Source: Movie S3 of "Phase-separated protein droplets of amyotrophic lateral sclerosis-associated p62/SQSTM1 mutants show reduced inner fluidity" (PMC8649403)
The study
P62 forms bodies in the cytoplasm together with ubiquitinated proteins. The authors express wild-type p62 or p62 carrying single missense mutations in or near its LC3- and KEAP1-interacting regions, many of them linked to ALS/FTD, and compare binding partners, NRF2 activation, autophagic turnover and the physical properties of the p62 structures.

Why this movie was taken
It is one of ten matching time-lapses (S1 wild type, S2-S10 mutants); this one is the ALS/FTD-related mutant D337E. According to the text, GFP-tagged p62 was expressed in p62-deficient Huh-1 cells by doxycycline for 48 h. Single panel, greyscale; the bright signal is GFP-p62 D337E. No other marker is described, and nothing is bleached in this series. The printed clock runs from 0 min to 2 h 59 min; the frame interval is not stated. About half of the file's 540 frames are duplicates. Scale bar 10 µm.

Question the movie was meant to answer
How do p62-positive structures made of this mutant behave over time in living cells, and does that behaviour meet the criteria for liquid droplets?

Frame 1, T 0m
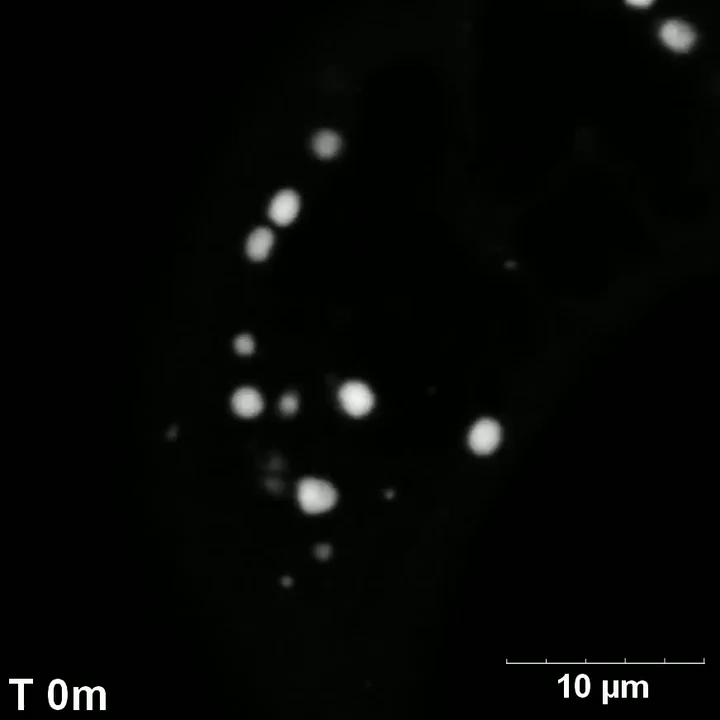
P62 is a scaffold and autophagy receptor. From other work, its PB1 domain builds filaments and its UBA domain binds ubiquitin chains; together these multivalent contacts condense p62 and ubiquitinated proteins into bodies. The LIR recruits LC3 on forming autophagosomes, and the neighbouring KIR captures KEAP1, freeing NRF2. D337E swaps one acidic residue for another beside the LIR's key tryptophan, so it might subtly weaken LC3 binding while leaving the assembly domains intact. Because the Huh-1 cells lack endogenous p62, the labelled bodies are built without wild-type p62. The film asks whether they behave as liquids: rounding under surface tension, and fusing and relaxing on contact.

After 48 h of induction, GFP-p62 D337E is already strongly condensed. Roughly a dozen bodies, from about 0.5 to 2 µm, stand out against a very faint cytosol, so most detectable p62 appears to be in the condensed phase. Most are smooth and round or slightly oval, as surface tension would produce. One large body near the lower group is blunt and asymmetric, possibly an incomplete fusion or two overlapping bodies, and an oval pair lies close together without merging. Roundness alone cannot prove liquidity; dimmer bodies may simply lie out of focus.

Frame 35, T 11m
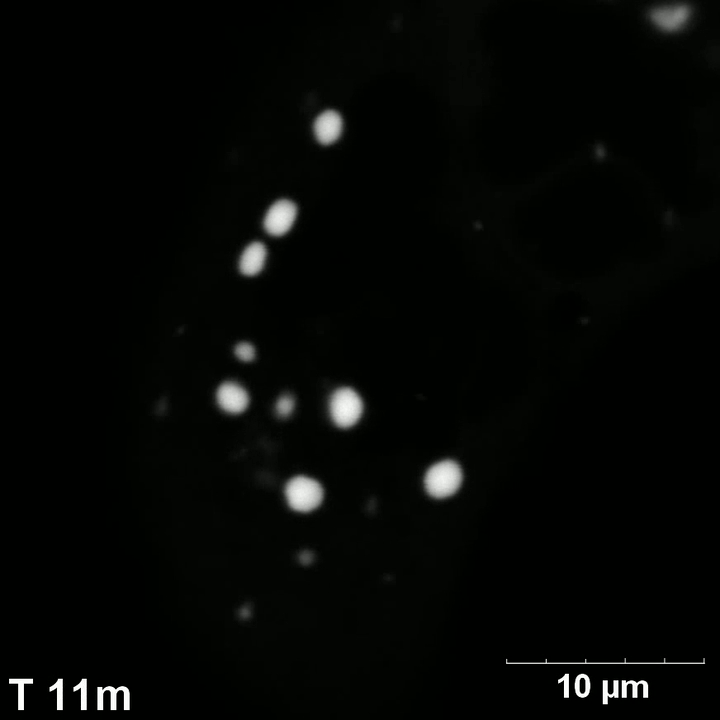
The D337E bodies are mobile and keep their smooth outlines, but no fusion is clearly resolved. The body beside the cell's inner edge wanders little for about 9 min, then shifts roughly 3 µm in the last 2 min while its neighbours move far less. That burst cannot be whole-field drift; local cytoplasmic flow or motor-driven pulling is probable, and the body stays compact throughout.

The blunt body in the lower group has become rounder. This fits surface tension slowly relaxing an uneven droplet, but rotation or a change of focal plane could do the same. The close pair remains separate and oval, both long axes roughly aligned with the line joining them. Perhaps the surrounding cytoplasm squeezes them, or they have not truly touched, so their failure to merge does not argue against liquidity. The uppermost body brightens after first dimming, probably by moving through focus rather than recruiting p62.

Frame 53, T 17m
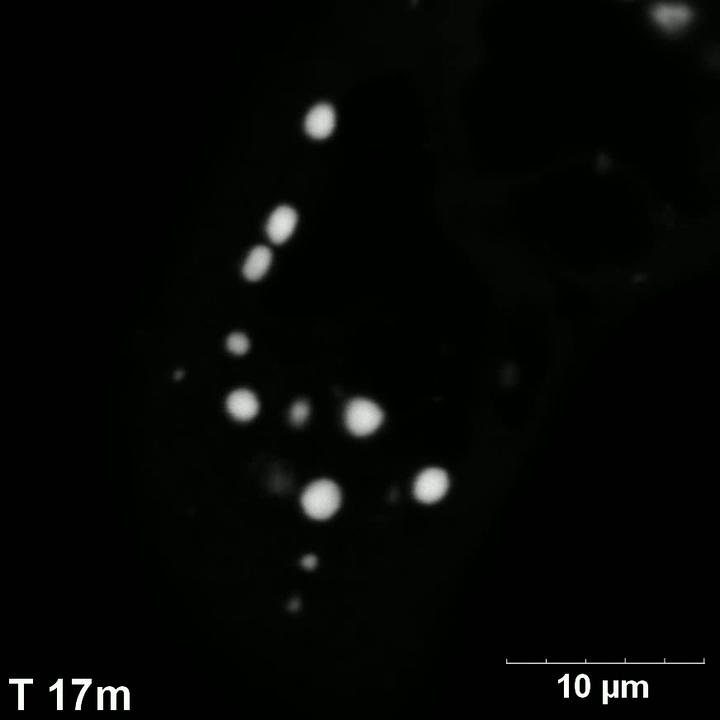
The D337E bodies keep moving and changing outline without fusing. The large bodies of the lower group shift in different directions: the one near the cell's inner edge continues its earlier travel toward its two large neighbours, which themselves move slightly toward it, so the gaps close by about 1.3-1.5 µm while the upper bodies hardly follow. Cytoplasmic flow or cytoskeletal pushing probably stirs them locally, since stage drift would move all of them alike. A small body near the bottom of the cell travels about 2.5 µm.

The central large body is upright and oval until about 15 min, then becomes broader with a blunt corner at little change in apparent size. A soft droplet pressed by its surroundings could do this, but so could an uneven body turning. The lowest large body is angular for several minutes before looking nearly circular, so its earlier rounding was not one steady relaxation.

The close pair draws slightly nearer, yet a dark gap remains and both stay elongated. True contact, and therefore fusion, is still untested.

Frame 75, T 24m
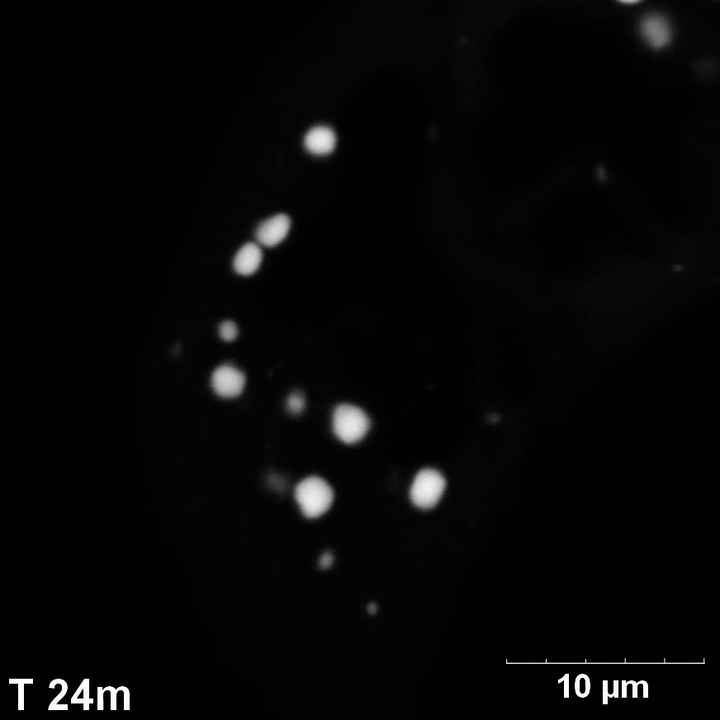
The D337E bodies along the outer side of the cell are being gathered closer together, which brings the oval pair to near or actual contact, still without fusion. The uppermost body moves down about 1 µm while the small and large bodies below the pair move up by a similar amount, so the row shortens from about 15 to 13 µm. Stage drift cannot produce this convergence; local cytoplasmic contraction or flow probably does.

The pair's centres close from about 2.4 to 2.0 µm, mostly by about 19-20 min, and the dark gap shrinks to a narrow notch, near the limit of what the optics resolve. If they are truly touching, coalescence is slow or blocked by a thin barrier; if stacked at different depths, fusion remains untested.

The body nearest the inner edge goes from oval to nearly round and back to oval, and the uppermost rounds only in the last minute or two. Such reversible changes fit soft droplets under changing stress, though turning could mimic them.

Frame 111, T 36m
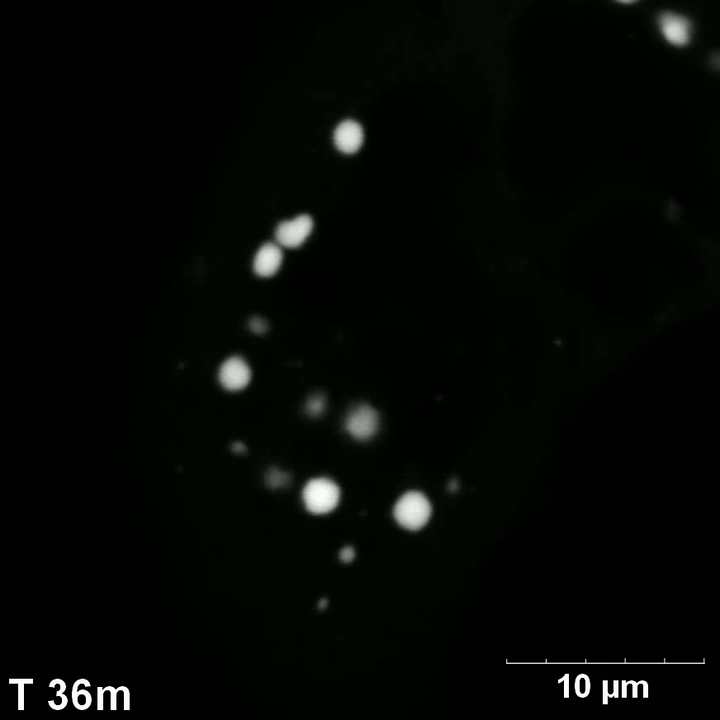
The D337E bodies keep being reshaped without merging, and the pair now bears more strongly on fusion. Its centres stay about 2.0 µm apart for 12 min while both members shift together by about 1 µm, separated only by a narrow notch. If they truly touch, coalescence is slow or blocked, perhaps by a membrane, a surface coat or stiff material; different depths would still excuse them.

The upper member, a smooth oval at first, becomes bent and lobed from about 32 min. A soft droplet pressed by an organelle or filament could do this, as could a small body overlapping or joining it, or a tilted shape turning.

The two lowest large bodies round up, the one near the inner edge by about 28 min and its angular neighbour by about 30 min, and both stay nearly round, fitting surface-tension relaxation better than the earlier brief changes. They also draw about 1 µm closer. The central body, notched near 28–30 min, dims and blurs, probably leaving focus rather than losing p62.

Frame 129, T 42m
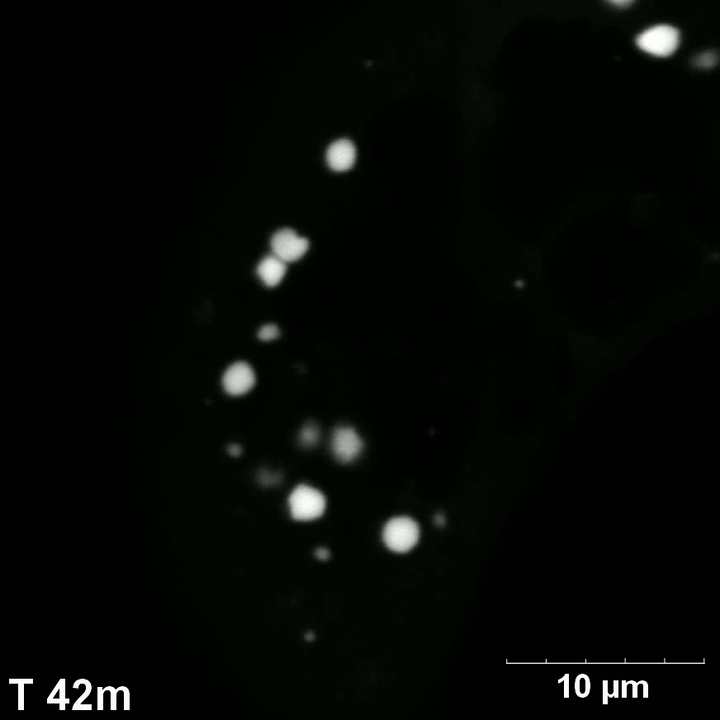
The D337E bodies are pressed closer and deformed again, yet none visibly fuses. The pair's centres close from about 2.0 to 1.6 µm, but each member keeps its own outline across a narrow cleft. Part of that approach reflects the upper member's change of shape: it dims and looks bent around 38 min, then returns as a broader body with a notch facing the cell interior. That dent persists while focus changes. A vesicle or filament indenting a soft droplet would explain it, as would two overlapping lobes or a turning body. In other work, autophagosomal membranes can wet and bend p62 droplets, but no membrane is labelled here.

The angular lower body, nearly round at 36 min, regains corners by 41-42 min, so its rounding was not lasting; its neighbour turns oval, then round again. Such repeated reversals favour deformable bodies under changing stress, though rotation remains possible. The central body and its faint neighbour shift together by about 1.5 µm while the large outer body barely moves, consistent with local cytoplasmic flow.

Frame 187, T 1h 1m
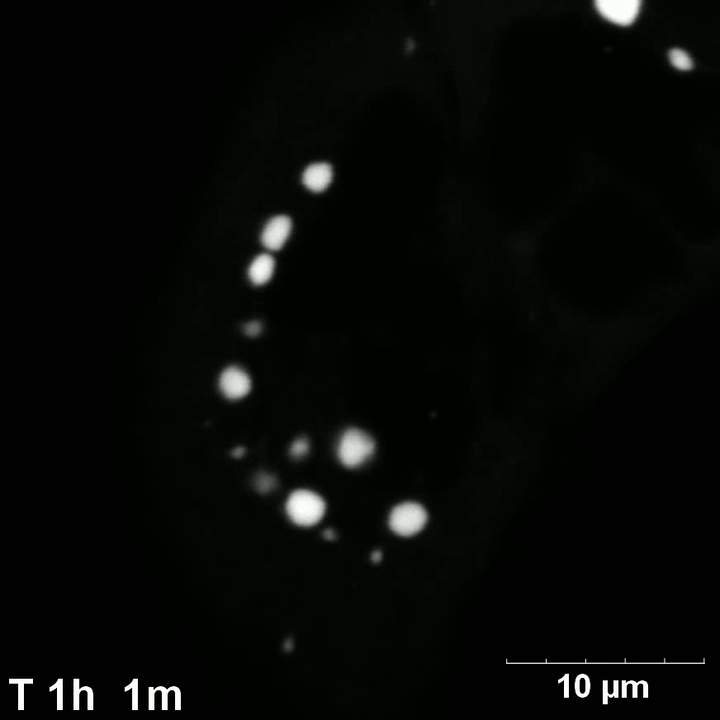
The D337E bodies go on deforming, touching and parting, and no fusion is clearly resolved. The pair's upper member keeps its dent until about 47 min, but by 48-49 min it is a smooth oval. Surface tension could round a soft droplet this quickly once an indenting vesicle or filament withdraws, although an overlapping lobe leaving focus, or rotation, could look the same. The pair's centres then move back from about 1.6 to 2.0 µm, with a narrow gap between them, so their closest approach created no lasting bridge.

Below, two small bodies meet large ones. One comes close to the angular body by 52 min and remains distinct for at least 9 min. Another lies against the body nearest the inner edge from about 50 to 56 min, then moves clear, so either a barrier kept them apart or they lay at different depths. At the field's edge, a large body and a blurred neighbour come to share one broader outline between about 53 and 59 min; they may have fused, but overlap partly out of view could look the same.

After about 52 min, the uppermost body closes on the pair by nearly 2 µm, so cytoplasmic forces still gather this row. The central body brightens again, supporting my earlier view that it had left focus rather than lost p62.

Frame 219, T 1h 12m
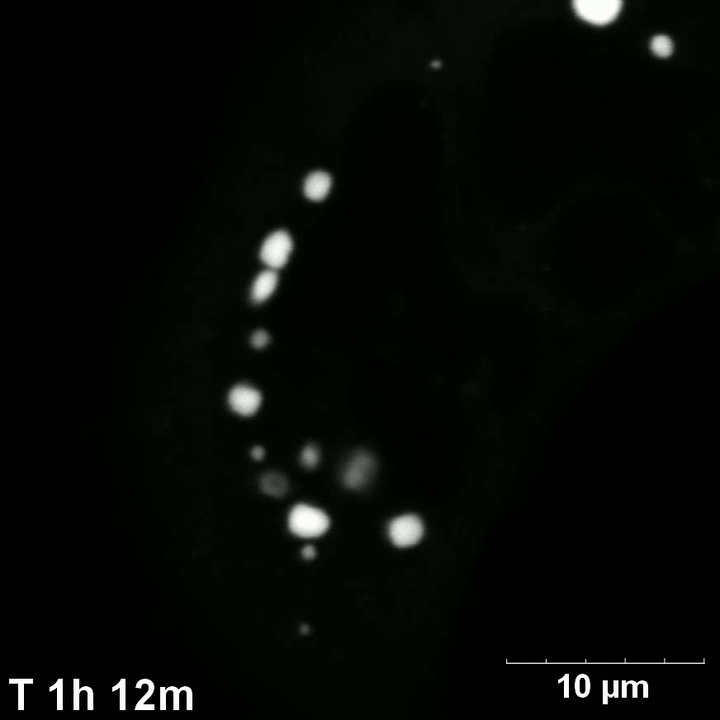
The D337E bodies show their first well-resolved fusion, probably a true capture. The small body that earlier touched and left the one nearest the inner edge returns, joins its underside by a narrow neck at 1 h 10 min, is a blunt peak at 1 h 11 min and leaves a smooth outline by 1 h 12 min. Surface tension would draw a small liquid droplet into a large one this way; it stays visible until contact, so slipping out of focus explains the shortening neck less well. Because the earlier contact failed, a thin barrier or different depth probably decides when merging starts.

The central body reveals an uneven interior. From about 1 h 5 min it turns mottled, then shows a notch facing the cell interior and, at 1 h 10 min, a dark band between two lobes, while dimming overall. A vesicle or membrane pressing into a soft droplet could explain this, as could adhering lobes or an irregular cap seen as it leaves focus. Dimming is not evidence of p62 loss or autophagic turnover.

The pair's centres stay about 2 µm apart without joining. The angular lower body flattens into a broad, blunt oval, and the small body beside it slides about 1 µm around its underside, still separate.

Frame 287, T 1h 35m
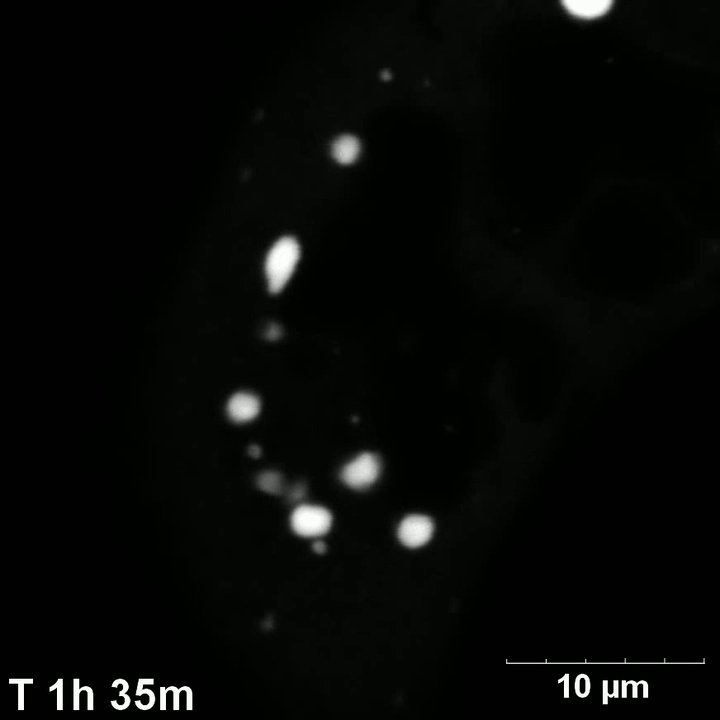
The D337E pair finally coalesces, the clearest sign of liquidity so far because two bodies of similar size become one. Its members still have a cleft between them at 1 h 24 min; within about a minute p62 fills it and makes one two-lobed body. This then shortens from about 3.7 to 3.1 µm and broadens into a teardrop by 1 h 35 min, as surface tension would draw the smaller lobe into the larger. The smaller lobe stays bright as it shrinks, so loss of focus explains this poorly. Since joining was abrupt, the long delay probably reflected a thin barrier or a gap below resolution rather than solidity, although slow rounding over about 10 min implies viscous material.

At the field's edge, a small body reaches its large neighbour by 1 h 23 min, is joined to it at 1 h 25 min, and only a rounded outline remains by 1 h 31 min: probably another fusion, partly out of view. The body nearest the inner edge is drawn out and notched at 1 h 25-26 min, about 2.2 by 1.7 µm, and nearly round again by 1 h 31 min, so it too recovers its shape, unless it merely turned.

The central body returns bright and without its dark band, so its dimming was not p62 loss.

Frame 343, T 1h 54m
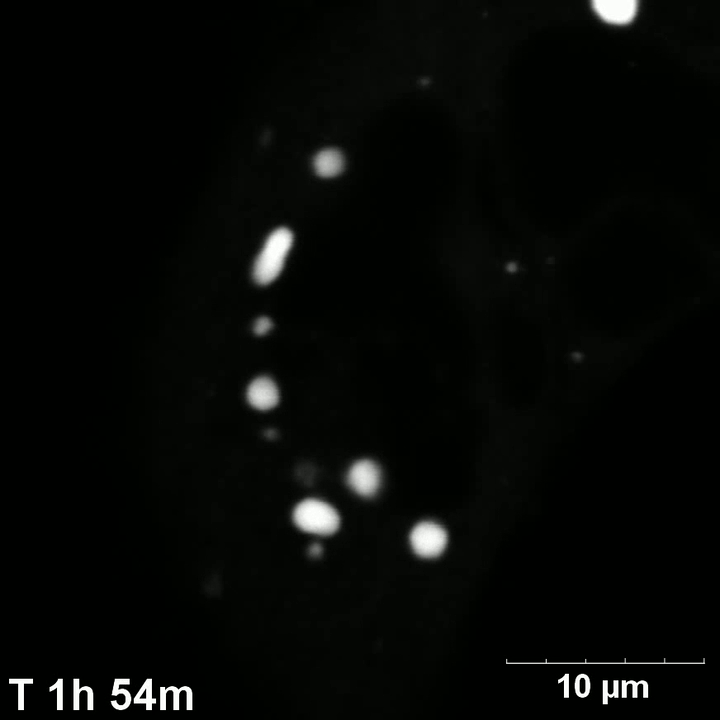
The D337E bodies now show another probable fusion, complete within about 7 min of contact. One of the two faint bodies above the angular lower body reaches its upper surface by 1 h 38 min, is reduced to a low peak by 1 h 41 min, and is absorbed into a smooth outline by 1 h 45 min. The shrinking bridge fits a small droplet draining into a large one, although slipping out of focus could also hide it. The large body ends longer, about 2.4 instead of 2.1 µm; so small a partner could account for only a little of that, so the rest is probably stretching. The small body beneath it still does not join, so contact geometry or a barrier probably decides which bodies merge.

The earlier fused pair first completes its rounding, losing its tail to become a stout oval about 2.6 µm long by 1 h 38 min. It is then drawn out into a rod about 3.3 µm long and narrower, sometimes faintly waisted. Surrounding cytoplasm or filaments probably squeeze or stretch a soft droplet, though tilting could contribute. The waist leaves incomplete mixing possible, but no gap reopens.

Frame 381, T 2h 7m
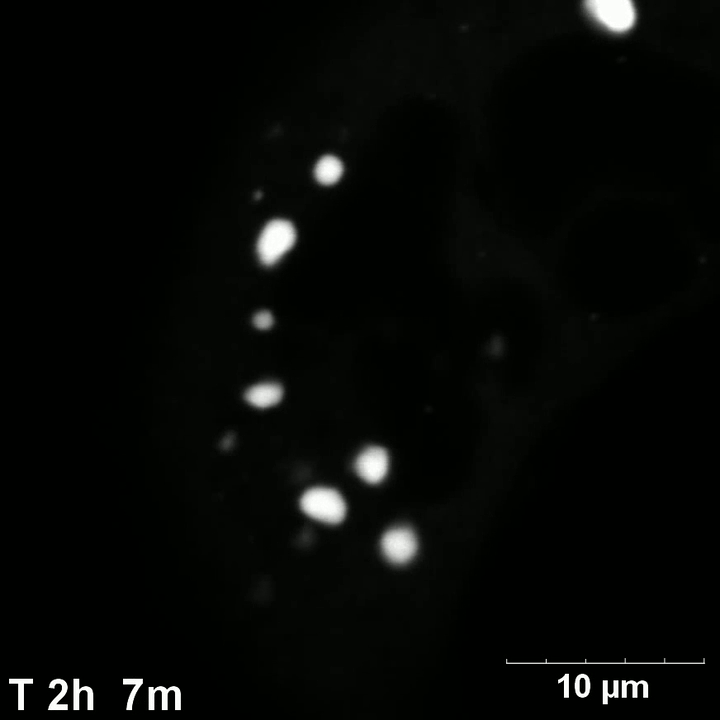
The D337E material in the fused pair recoils, the behaviour expected of a liquid once a stretching force eases. The rod-like body stays extended until about 1 h 58 min. Its upper end then swells while the lower end tapers, giving a stout teardrop by 2 h 7 min; its length falls from about 3.4 to 2.7 µm as it widens from about 1.2 to 1.8 µm. Surface tension probably draws p62 from the narrow end into the broad one, although tilting could contribute. The faint waist disappears and no gap reopens, so lasting separation inside the body now looks less likely.

Lower in the row, a nearly round body flattens sideways to roughly 2.0 by 1.4 µm, mainly after 2 h, so local squeezing probably still reshapes neighbours independently. The body nearest the inner edge moves about 1.5 µm toward the angular one without contact. The small body beneath the angular one blurs but remains separate, probably leaving focus, so no new fusion is evident.

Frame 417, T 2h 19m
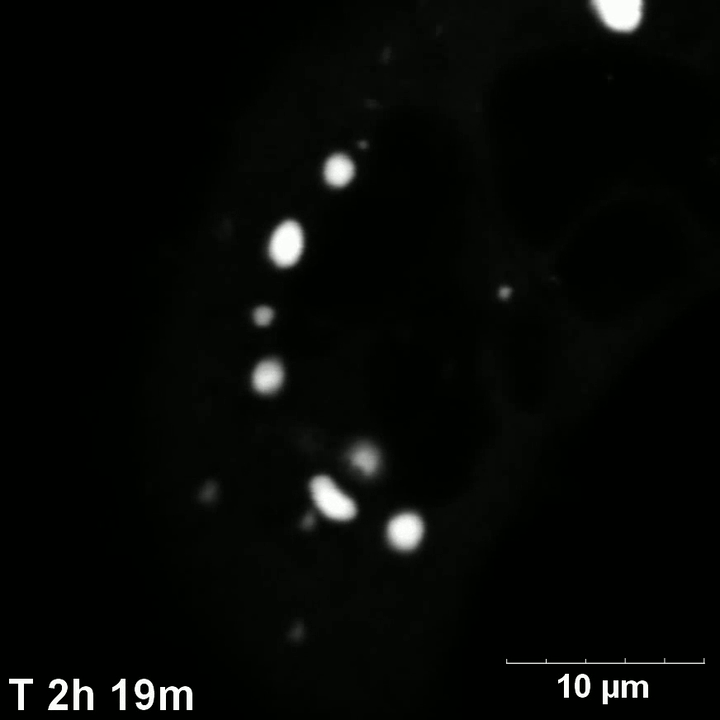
The D337E bodies are again reshaped one by one, some relaxing while another is held stretched. The fused pair's teardrop loses its taper by about 2 h 11 min and becomes a smooth oval, roughly 2.4 by 1.7 µm, so surface tension probably completed the recoil. The flattened body lower in the row turns wedge-shaped by 2 h 9 min and is almost round by 2 h 17 min, again fitting a soft droplet released from squeezing, though turning could contribute.

The angular lower body does the reverse. Within about 4 min it becomes a rod about 2.9 by 1.3 µm, stays elongated through 2 h 19 min and ends slightly bent. A liquid would need sustained force from filaments, membranes or neighbours to keep that shape; a stiffer or flattened body seen edge-on remains possible.

The small body beneath it sharpens again yet stays separate, supporting focus loss earlier. The central body dims and blurs abruptly, then partly brightens, probably for the same reason. No new fusion is visible.

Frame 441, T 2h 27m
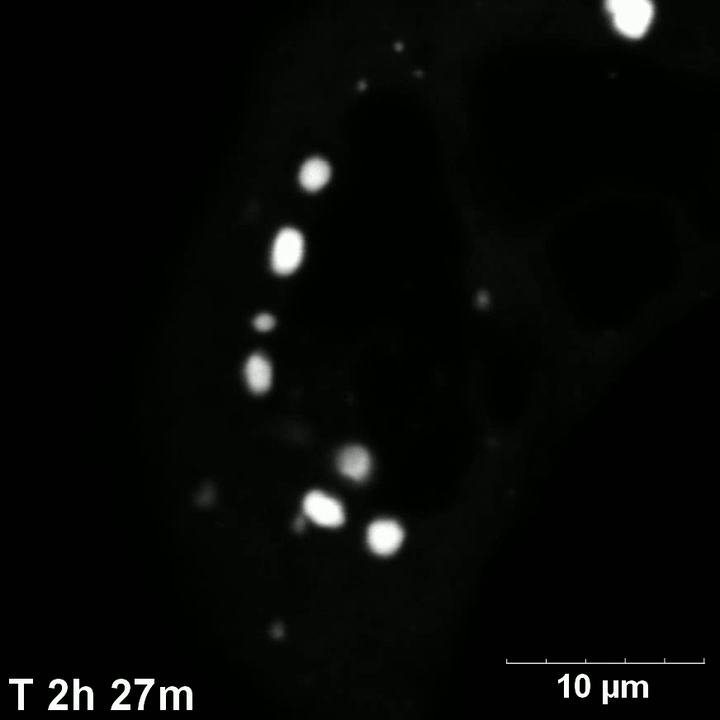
The bent D337E rod relaxes once more, which weakens the alternative I raised last time, that it was a stiff body. It straightens by about 2 h 21 min, then shortens and thickens into a stout oval by 2 h 25-27 min, from about 2.9 by 1.3 to 2.4 by 1.6 µm. Surface tension would do this once the filaments, membranes or neighbours holding it let go; a flattened body turning toward us is still possible. Recovery over several minutes again suggests a viscous material.

Meanwhile the body lower in the row, nearly round until about 2 h 24 min, becomes an upright oval of roughly 2.2 by 1.4 µm within a minute or two. It was earlier flattened sideways, so the local load has probably changed direction, although rotation could mimic this. The fused pair stays a single oval.

The angular body and its neighbour at the inner edge draw about 0.6 µm closer without contact, and the small body underneath remains distinct. The central body sharpens again, consistent with returning focus.

